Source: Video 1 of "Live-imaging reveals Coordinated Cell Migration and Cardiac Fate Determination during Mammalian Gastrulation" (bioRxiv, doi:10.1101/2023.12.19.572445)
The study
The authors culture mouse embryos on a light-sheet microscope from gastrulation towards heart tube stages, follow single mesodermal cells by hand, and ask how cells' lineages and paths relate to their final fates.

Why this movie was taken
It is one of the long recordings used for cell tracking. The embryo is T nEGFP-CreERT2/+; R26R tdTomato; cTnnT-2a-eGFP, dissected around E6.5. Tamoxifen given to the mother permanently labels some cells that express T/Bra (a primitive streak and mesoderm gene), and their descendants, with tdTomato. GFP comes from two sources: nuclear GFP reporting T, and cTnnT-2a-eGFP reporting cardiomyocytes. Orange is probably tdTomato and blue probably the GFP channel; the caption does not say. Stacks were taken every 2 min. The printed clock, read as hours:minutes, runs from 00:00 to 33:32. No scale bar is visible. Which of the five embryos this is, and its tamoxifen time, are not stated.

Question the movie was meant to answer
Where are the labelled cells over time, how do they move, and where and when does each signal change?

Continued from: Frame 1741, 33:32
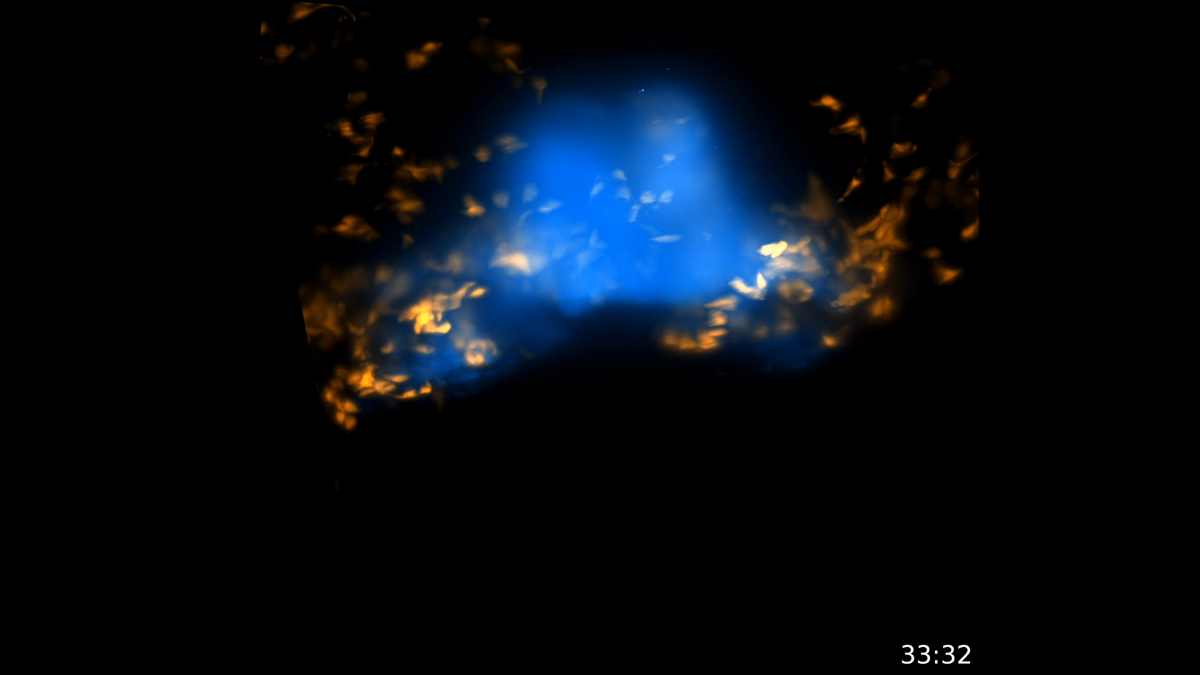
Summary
Epiblast cells that switch on T become mesoderm or axial tissue. tdTomato keeps a record of that past T expression, and cTnnT-GFP later reports cardiomyocyte differentiation. The embryo is seen mainly from its anterior, ventral side: the bright distal T domain is probably the anterior streak and node, and the T band running from it towards the heart is probably axial midline mesoderm, with more of the streak lying out of view. From 00:00 to 10:16 the embryo enlarged, T-GFP strengthened and the band lengthened, while labelled cells outside it divided and dispersed, mostly GFP-negative. From 10:16 to 21:04 the band grew about half as long again and narrowed while covering a similar area, as convergent extension would do. A hazy second GFP signal appeared at the proximal border at about 13:30. It became an arch with a weak midline bridge by 16:44, two bright lobes by 23:10 and a filled arch by 24:58, as expected of a cardiac crescent. From about 28:08 to 33:32 the arch bulged proximally into a rounded dome, probably an early heart tube, though no lumen or beat was resolved.

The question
The movie answers it partly. Labelled cells begin proximally and along both flanks (00:00), multiply (10:16), and later occupy extraembryonic tissue, both heart lobes and flank mesoderm (23:10). The groups on the proximal part of each side lie where the lobes form and turn pale as GFP rises (16:44 to 21:04), whereas the flank cells farther distal stay largely GFP-negative. Cells move by tissue growth, individual crawling and, later, folding. T-GFP rises during the first hours and persists in the axial rod to at least 29:28; its disappearance by 32:02 is probably loss from view. Probable cTnnT-GFP begins at about 13:30, is strong by 21:04, and fills the midline notch by 24:58. The frames at 10:16, 16:44, 23:10 and 33:32 show this best. Individual origins and final fates need 3D tracking, because depth overlap and imaging changes break continuity.

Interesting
1. Neighbouring labelled cells disperse unequally: one distal cluster stays tight while a bright pair near the border multiplies and loosens by 10:16. Local adhesion or guidance may decide whether sisters share a destination. I am moderately sure of the difference but not of kinship. Sparse multicolour clones tracked in 3D, with cadherin perturbation, could test it.

2. The axial rod contains few obvious tdTomato cells (23:10, 27:00), while the heart lobes contain many. Tamoxifen may have caught mainly cells that left the streak before most axial cells were labelled. I am fairly sure of the contrast and unsure of the cause; inefficient recombination is an alternative. Staggered tamoxifen doses with NOTO or FOXA2 staining would help.

3. cTnnT-GFP appears near the midline and in one half of the crescent about an hour and a half before the other half reaches the same weak level (14:44 and 16:20). One side may differentiate first, but staining of other mouse embryos found no left-right difference in cTnnT (PMC5731822), so unequal depth is a strong alternative. I am sure of the delay in this view and unsure it is biological. Imaging several embryos from opposite sides, with intensities corrected for depth, would test it.

